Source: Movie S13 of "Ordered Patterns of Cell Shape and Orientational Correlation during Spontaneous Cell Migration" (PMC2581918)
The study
The authors film single Dictyostelium discoideum cells moving without any chemoattractant, in the vegetative (growing) or starved state. They trace the outline, measure the distance from centroid to edge in every direction over time, and compare wild-type cells with cells lacking PTEN and/or PI3K activity. PI3K makes the membrane lipid PIP3; PTEN removes it.

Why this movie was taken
It is the vegetative example of the combined condition: a pten-null cell (AX-2 background) treated with the PI3K inhibitor LY294002 (100 µM, added 30 min before recording). The methods describe phase contrast with a 20x objective and a thin agarose sheet laid over PI3K-inhibited cells to keep them on the substrate. There is no fluorescent marker. Single panel, grey levels only. The paper gives 1 s between images and recordings of about 500–600 s; the exact span of this file is not stated, and many of its frames are duplicates. No printed clock or scale bar.

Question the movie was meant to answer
How do the shape and position of a vegetative cell change over time when both PTEN and PI3K activity are removed?

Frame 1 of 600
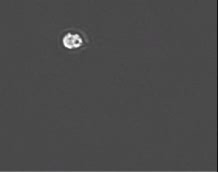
This is a single vegetative Dictyostelium amoeba, which crawls by polymerising actin into pseudopods at its edge while myosin II in the cortex contracts and pulls the rest of the body along. In wild-type cells, PI3K makes PIP3 on patches of membrane, where it promotes actin assembly, and PTEN removes it elsewhere, helping to separate protruding from retracting edge. This cell has no PTEN, and LY294002 blocks its PI3K, so it probably has little PIP3 and no normal way to pattern it. With no chemoattractant either, the experiment asks whether the actin cortex can still organise protrusions and move the cell by itself.

At the start the cell is compact and only slightly elongated, with no long pseudopod and no clear front or tail. Its edge is not smooth, though: two short knobs with a notch between them suggest small local protrusions, either actin-driven or pressure-driven blebs, which phase contrast cannot separate. The round dark body near one end is probably a vacuole, perhaps the contractile vacuole that expels water, though a nucleus is possible. The faint tapering rim beyond that end could be a thin lamella, but the phase halo makes this uncertain. One frame cannot show whether the cell is moving.

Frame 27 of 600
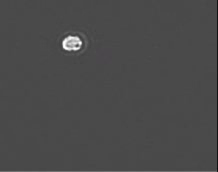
The cell is remodelling its cortex and starting to shift, so the actomyosin system still works even though PIP3 patterning is probably lost. The edge carrying the two knobs draws in and the knobs flatten into low bumps, while the opposite edge advances and gains a shallow notch between two broad lobes. The cell body moves steadily that way, by only about a ninth of its length. Probably myosin II contracts the knobbed side while weak actin-driven protrusion, pressure-driven flow, or both push the other side out.

The movement runs across the long axis and the two edges move by similar amounts, so the cell shifts without lengthening or flattening. This is not the elongated, pseudopod-led form of a strongly polarised amoeba, and the shift is too small to call lasting polarity.

The tapering rim is soon replaced by an even halo, which fits withdrawal of a small thin projection. The dark body changes shape but never disappears, so no complete vacuole discharge is seen.

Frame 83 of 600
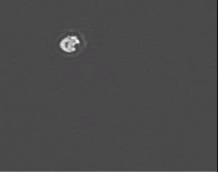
The cell develops an asymmetry, but mainly by opening its edge inward rather than sending out a long pseudopod. The original dark body fades early and a shallow dent forms in the margin next to it. Before it is gone, a second dark spot appears in the end knob beside it, roughly doubles in size over about fifteen frames, then breaks through the knob's wall and becomes a deep notch between two stubby lobes. A vacuole swelling and opening to the outside would look like this; so would a pocket of outside fluid under a curled lobe. The fading of the first body fits contractile vacuole discharge, but a change in thickness could hide it.

On the flank, a thin rim suddenly spans the older notch, holds a dark pocket for a few frames, then collapses as the gap fills. It may be a thin lamella or a cup rim; no vesicle persists, so uptake is not shown.

The opposite end tapers. Displacement lags behind this reshaping: the body drifts slightly sideways and back, then late on both ends shift together by about a seventh of its length, tapered end leading. This is along the long axis, not across it as before, so the earlier direction was not maintained.

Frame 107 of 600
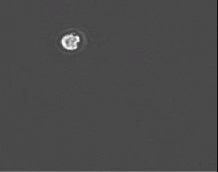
The cell abandons the asymmetry it had just built, so its polarity is again short-lived. The tapered end, which led the last shift, draws in and rounds, leaving the cell shorter and more compact. The cleft at the other end persists for most of the interval, then becomes a shallow step late on. Its lobes probably relax or cytoplasm refills the gap. No distinct new vacuole appears there, which weakens the macropinocytic cup idea without excluding it.

Meanwhile the cell starts a new projection on one flank: a tiny bump extends late into a thin, slightly curved process. Its slenderness fits a filopodium-like, actin-based extension better than a rounded bleb, though a retraction fibre or the edge of a thin fold is possible. The cell body drifts toward this flank by roughly a tenth of its length, across its previous direction. The drift begins before the process is clear, so the process probably does not pull the cell.

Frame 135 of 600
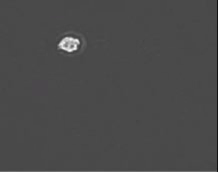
The cell withdraws its newest projection and reverses direction, so again no protrusion becomes a lasting front. The thin process shortens to a bump early on and is later absorbed into the edge. This happens before the body clearly moves away, which fits active withdrawal of a filopodium-like extension better than a retraction fibre. The body pauses for about half the interval, then shifts obliquely, away from that flank and toward the tapering end, by about a seventh of its length, more than undoing the last drift.

The end opposite the cleft gradually tapers and, late on, rapidly extends into a frayed point with short fine spikes. Local actin assembly probably drives this. The cleft end stays nearly in place, so the cell also lengthens slightly and becomes narrower.

The cleft becomes shallow, with dark spots close behind it for a time, and two dark bodies are clear inside the cell by the end. They could be vacuoles, but since neither can be traced from the cleft, macropinocytic uptake remains unproven.

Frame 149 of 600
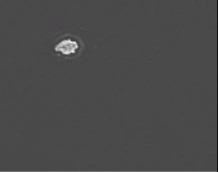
The cell now builds on its newest protrusion instead of withdrawing it, while the body keeps the oblique heading it took in the last interval. The frayed tip first shows two prongs, which merge into a single point and then thicken into a blunt lobe. Actin assembly between the spikes, with cytoplasm flowing in behind, probably fills it out. The body moves by about a seventh of its length, more sideways than toward the lobe, so the lobe is not clearly steering it. The end opposite the lobe also advances, but less, so the cell stretches slightly. Front and rear are thus coordinated and the direction is held, despite the probable loss of PIP3 patterning, though this is still too short to call stable polarity.

The rear is still remodelling: the old cleft flattens, small lobes and a new notch form there, and a small bump grows on one flank, so protrusive activity is not confined to the front.

Both dark bodies fade early, leaving a diffuse, mottled interior. Contractile vacuoles discharging could explain this, but a change in cell thickness could also reduce their phase contrast.

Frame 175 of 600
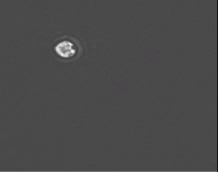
The cell stops extending its front lobe but does not lose the ground it gained, because the rear and body catch up. The lobe first narrows at its base into a knob, then shrinks to a point that merges into a broadening front. Its tip stays almost in place while the rear advances, shortening the cell by about an eighth. Actin assembly has probably stalled at a tip that may still be anchored, while rear contraction pushes cytoplasm forward. The body keeps the same oblique heading as in the last two intervals and slows only near the end. Together they make one nearly straight run of almost half a cell length, the first sustained polarity in the movie, although it lies well off the axis of the lobe.

Late on, the flank bump and most of the outline smooth out and the cell rounds up, while the notched rear opens into a deep, rounded cleft beside a compact, probably thicker lobe. Local cortical contraction could produce this. A second rear notch ends as a dark spot inside the margin; this could be an enclosed pocket or a vacuole, but no sealing is resolved, so macropinocytosis remains unproven.

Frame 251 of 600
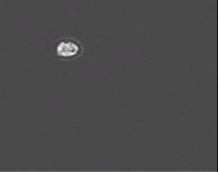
The cell reverses its weak polarity: the former front withdraws, and the notched former rear becomes the leading end. The front loses its point and draws in early, and the cell becomes almost round and pauses. At the other end, the lobe beside the cleft narrows to a spike between two notches. Its tip barely moves, so the neighbouring edges probably retracted around an anchored or stiff, actin-supported tip. The flank beside one notch swells for a time into a rounded lobe.

Late on, both notches are roofed over rather than simply filled. A lip curls from the flank across one, and a thin rim spans the other, within about ten frames of each other. Each leaves a dark body inside, while that end advances as a smooth, blunt taper. Actin-driven lips enclosing fluid, as in macropinocytosis, or thin lamellae covering the notches would look alike, and sealing is not resolved. The flank-side body fades quickly; the other persists just behind the new leading edge.

The body ends up displaced by roughly a tenth of its length, undoing part of the earlier advance, and the cell is flatter and longer. Meanwhile one flank contracts into a new notch between two bumps, which becomes shallower by the end.

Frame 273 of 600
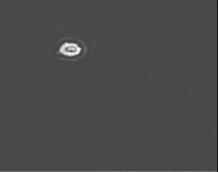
The cell keeps the direction of its last shift, so this weak polarity continues, and it now moves in a clear front-then-rear sequence. The leading end creeps forward first while the rear moves little, stretching the cell slightly. Late on, the rear draws in as the front continues, so the body is carried forward by about a seventh of its length in all. One rear corner thins and remains almost in place as a faint tail. It is probably a retraction fibre or small adherent remnant, with myosin II contraction pulling the cell away from it; any role for myosin is inferred.

The flank notch closes, leaving one bump, and the front ends with a small point beside a shallow step. A second, smaller dark body appears for a time behind the first. The first stays just behind the front margin, shrinks to about half, then vanishes within a frame or so, leaving no lasting notch. This fits contractile vacuole discharge or fusion of an enclosed pocket with the surface. However, the interior changes at nearly the same time into a ring-like pattern with a brighter rim, so rounding, thickening or a focus shift could also hide it.

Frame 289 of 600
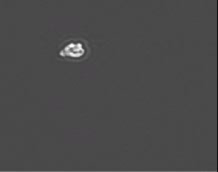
The cell keeps moving in the direction of its last shift, so this is its second sustained run, comparable to the earlier oblique one but now along its long axis, and still no long pseudopod leads it. The leading edge advances by about a seventh of the cell's length, losing its small point and becoming broad and blunt; actin assembly, cytoplasmic flow, or both could drive this.

The rear narrows while the thin tail first holds its place, then fills into a bright knob on a short neck and moves forward. Cytoplasm has probably entered the tail as rear contraction squeezed the body, and its adhesion then loosened. This makes the earlier retraction-fibre reading less likely; it looks more like a cell-body tail or uropod.

Meanwhile the flank near the front raises a second bump, and a notch opens between it and the older one and persists, so the cortex still protrudes and contracts sideways during migration. The ring-like interior breaks into curved dark bands, with a dark spot near the front; whether this is a vacuole remains uncertain.

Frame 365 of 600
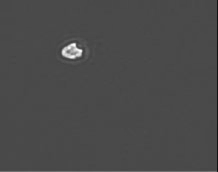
The cell's run now stops: its rear catches up, but its front stalls and then draws back. The knobbed tail shortens early and merges into a broad, rounded rear. This supports its being a cell-body tail whose contents were pulled back into the body, probably by myosin II contraction. The rear then holds its place while the front retreats slightly, leaving the cell about a seventh shorter, so actin assembly at the front has probably faded.

The older flank notch fills in. The dark spot near the front becomes a round body behind a thin rim, which opens and leaves two short prongs around a gap. A dim rim then closes the gap again around a dark body, fades, and leaves the two prongs once more before the space fills into a small squared lobe. Repeated opening and closing at one place fits a contractile vacuole that refills after discharge, or a shallow cup whose rim does not hold; no vesicle moves inward, so uptake is not shown.

Late on, the edge between the flank peak and the front flattens, then caves into a deep notch. Local contraction or failed protrusion there probably leaves the two corners standing out, rather than new pseudopods growing.

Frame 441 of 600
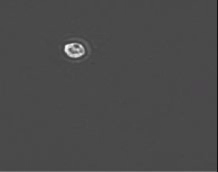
The cell turns its deep notch into what looks like an internal compartment, repeating on a larger scale the roofing of notches seen earlier. The notch first becomes shallower, then deepens again between the flank peak and the front corner. These lips curve toward each other: a small prong from the flank lip first bridges a dark recess, then the lip joins the front corner, and within about ten frames a continuous thin rim spans the gap. The rim then thickens, leaving a dark body just inside a smooth oval margin. A smaller gap on the other side of the front corner is spanned at the same time and leaves a second dark body, which fades by the end. Actin-driven lips may have closed around fluid, as in macropinocytosis, which normally needs PI3K; incomplete inhibition could allow it. A thin lamella covering the notch would look similar, and membrane sealing cannot be resolved. This revises my previous reading of the corners as passive remnants: they probably protrude actively.

The body stays almost in place until the gap closes, then both ends shift toward the former front by about an eighth of its length. The stalled direction thus resumes without a long pseudopod. Cytoplasm filling the lips, with rear contraction, probably contributes.

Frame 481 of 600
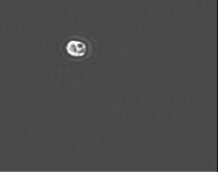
The cell keeps the newly formed compartment and only then moves again. For most of this interval it stays in place while the dark body beneath the flank first shrinks to less than half its area, then swells again to nearly its starting size and rounds up behind a continuous bright rim. This is harder to explain by a notch merely covered with a thin lamella. A macropinosome could lose water and shrink, but swelling again at the same place just under the margin fits a contractile vacuole filling better. The body never travels deep into the cell, and the movie cannot separate the two.

A second dark patch develops at the leading end, rounds up behind its own rim, then flattens against a dim, uneven stretch of margin. It could be a new shallow cup, a thin lamella or another vacuole.

Late on, the angular rear rounds off and draws in, and the body shifts by about a tenth of its length, obliquely toward the front and the compartment-bearing flank. Rear contraction probably drives cytoplasm forward, leaving the cell slightly shorter and perhaps thicker. Its weak polarity persists without any long pseudopod.

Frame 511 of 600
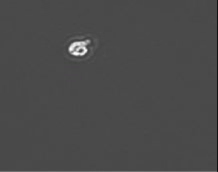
The cell sends out a new narrow protrusion from the flank–front corner, close to where the compartment had been. It first appears as a small knob on a faint, thin neck, then the neck thickens until it joins the body as a tapered arm. Actin assembly probably supports it as cytoplasm flows in; a bleb could also produce the knob, but the slender neck fits that less well. The rear draws in and the body moves forward by about a seventh of its length, mainly along its long axis, so its weak polarity continues.

Before this, the compartment stays large and then vanishes within a frame or two, while the margin over it looks unbroken; a notch opens in the front only afterwards. So sudden a loss fits contractile vacuole discharge, or fusion of an enclosed pocket with the surface, better than a cup slowly reopening. The dim-margined patch at the leading end, meanwhile, gains a bright rim and becomes the round dark body in the lobe across the notch, enlarging inside its closed rim. It too could be an enclosed pocket or a filling contractile vacuole.

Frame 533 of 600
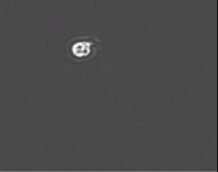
The cell keeps moving in the same direction, but the body catches up with its new arm instead of being led by further extension. The rear draws in steadily by about a sixth of the cell's length, while the front lobe advances less and mostly late, leaving a shorter, rounder body. Rear contraction, probably by myosin II, seems to drive this shift.

The arm does not become a broad front. It holds its length at first, then its knob thins to a faint spike that tilts toward the lobe, while the advancing body takes up its base. Cytoplasm has probably drained back from it, leaving an actin-supported or adherent tip. A faint streak beyond the tip could be a very fine process or part of the phase halo.

The dark body elongates, loses its closed rim and ends as a smaller spot near the front margin, with another dark patch farther inside. Partial contractile vacuole discharge is possible, but thickening of the rounding cell could also change its contrast.

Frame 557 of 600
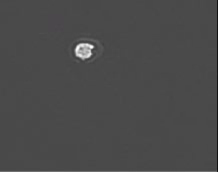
The cell re-uses its arm instead of withdrawing it. The spike refills into a tapered arm and lengthens while the rear draws in. The arm then shortens and ends as a thick, blunt lobe curving over a notch beside the front. Actin support with cytoplasm pressed in by rear contraction probably explains this. The arm and front lobe could be the lips of another cup, but the notch stays open.

While the arm lengthens, the body runs straight forward by about an eighth of its length. As the arm shortens, the body turns almost at right angles and moves away from the arm-bearing flank by about a tenth of its length, faster than before. A small bump appears on the opposite flank only as this turn is under way, so neither the arm nor the bump clearly steers the cell.

The faint streak beyond the spike disappears into an even halo, so a fine process there is unlikely. The dark bodies fade gradually into a mottled interior as the cell rounds; this fits thickening better than one abrupt contractile vacuole discharge, though small discharges remain possible.

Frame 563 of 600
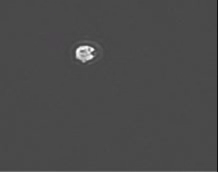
The cell turns the notch beside its arm into a deep, two-lipped cup by pushing out the second lip. The front lobe, previously blunt, extends steadily until it reaches almost as far as the arm, while the arm tip barely advances and the base of the notch stays recessed. This strengthens the cup reading, because one lip is actively growing, probably through local actin assembly with cytoplasm flowing in. Still, the lips have not met, so no uptake is shown; two competing protrusions would look the same.

Midway, a small dark spot appears in the base of the arm and becomes rounder behind a bright rim. It could be a filling contractile vacuole or a side pocket of the notch.

The body moves faster here than at any other time, about four times its usual speed, covering about an eighth of its length, mainly away from the arm-bearing flank and only slightly forward. It does this while compact, so the speed does not come from an elongated front. The bump on the opposite flank grows into a small knob on the side it moves toward, but it is too small to be clearly pulling the cell; contraction of the arm-bearing side or a change in adhesion could contribute.

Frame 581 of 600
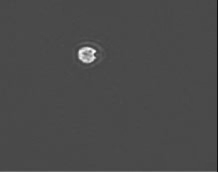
The cell lets its cup fill in without closing, so this notch gives no evidence of uptake. The two lips hold their spacing and advance only slightly, but the base of the notch moves forward until it is about half as deep, leaving the lips as short points. Cytoplasm pushed forward by rear contraction, new actin at the base, or both could do this. My earlier cup reading is therefore weakened: an aborted cup and two competing protrusions that stalled now look equally likely.

The rear draws in and the body shifts toward the front by about a tenth of its length, with a small continued drift away from the arm-bearing flank. Meanwhile the knob on the opposite flank broadens and merges into the edge, and the angular rear corner smooths, so the cell ends nearly round apart from the notch. Cortical tension probably drives this rounding.

The dark spot at the base of the arm persists, then loses sharpness within a mottled interior; no clear vacuole discharge is seen.

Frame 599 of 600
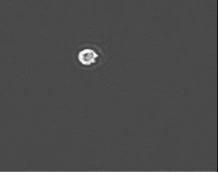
The cell breaks the balance between its two lips: the arm lip grows again while the other stalls. The arm sharpens and extends by about a sixth of the cell's length in the first half, probably by local actin assembly, as the other lip stays short. It then draws back slightly and thickens into a blunt triangle, probably as cytoplasm fills its base. The notch shifts to one side but stays open, so competing protrusions now seem likelier than an aborted cup.

The forward run pauses: the rear ends almost where it began, while the body drifts about a tenth of its length away from the arm-bearing flank, so the arm again fails to steer it.

The dark spot at the arm's base fades early, and the interior takes on a ring-like pattern inside a brighter rim, which fits thickening or a focus change.

Overall, cortical remodelling and weak, temporary polarity continue despite probable loss of PIP3 patterning. One cell without a control cannot show how much that loss alters them.

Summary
This pten-null cell, with PI3K inhibited, probably has little patterned PIP3. Its cortex nevertheless keeps remodelling: actin assembly probably builds small protrusions, while myosin II contraction probably draws edges in and pushes cytoplasm forward. No marker shows these molecules, and times are frame numbers because the true span is unknown.

Early on (1–120), the cell makes knobs, clefts and a thin process, and changes direction repeatedly. It then makes a nearly straight oblique run of almost half a cell length (120–175), rounds up and pauses. The former rear becomes the front (230–251), and a second run ends with a knobbed tail (240–308). After a stall it resumes by 441, moves forward steadily from about 470 to 549, then turns sharply and makes its fastest movement (about 550–566). Notches are repeatedly roofed over to leave dark bodies (230–251, 412–424), which later fade or vanish. From 500 one arm forms, thins and refills beside a notch. The cell ends compact, about one body length from its start.

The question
The cell stays motile but moves in short runs and pauses, along a path of about three cell lengths. Its shape varies from nearly round (about 196, 575) to moderately elongated (150, 296; length-to-width ratio at most about 1.8, mean 1.3), with short lobes, notches and spikes at changing sites but no long pseudopod. Speed is not related to elongation overall: one run ends at the greatest elongation, yet the fastest movement comes while compact. Its long axis does not rotate steadily, and elongation peaks do not form a clear regular rhythm in this one record.

The movie partly answers the question. In the paper's companion films, a wild-type vegetative cell is visibly more elongated (ratio about 2, up to 3), while an LY294002-treated wild-type cell is about as compact as this one (about 1.4). One cell per condition cannot attribute the difference to loss of PTEN and PI3K activity.

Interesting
1. Two-lipped notches seem to close into compartments (230–251, 412–424). Cells lacking PTEN or Ras-activated PI3Ks take up only about a tenth of normal fluid, yet PI3K-null cells still form active-Ras patches (PMC5154761), so cup-like lips may form without completing uptake. However, the main compartment shrinks, swells again and vanishes within a frame or two (441–488), which fits a contractile vacuole better; such vacuoles fill and empty repeatedly (PMC7262877). Low confidence in either. Test with fluorescent dextran, a contractile vacuole marker such as dajumin-GFP and a Ras reporter.

2. The cell can hold a heading that its protrusions do not set: the 120–175 run lies off the axis of its lobe, and the fast turn (550–566) goes away from the arm. Rear contraction or asymmetric adhesion may set direction. The headings are clear; the cause is a guess and chance is possible in one cell. Test by tracking many cells with labelled myosin II, with and without myosin inhibition.

3. The arm thins to a spike, refills and grows again at nearly the same place (500–599). Residual actin or adhesion may mark the site for re-use. Moderate confidence in the re-use, low in the mechanism. Test with LifeAct and interference reflection imaging.

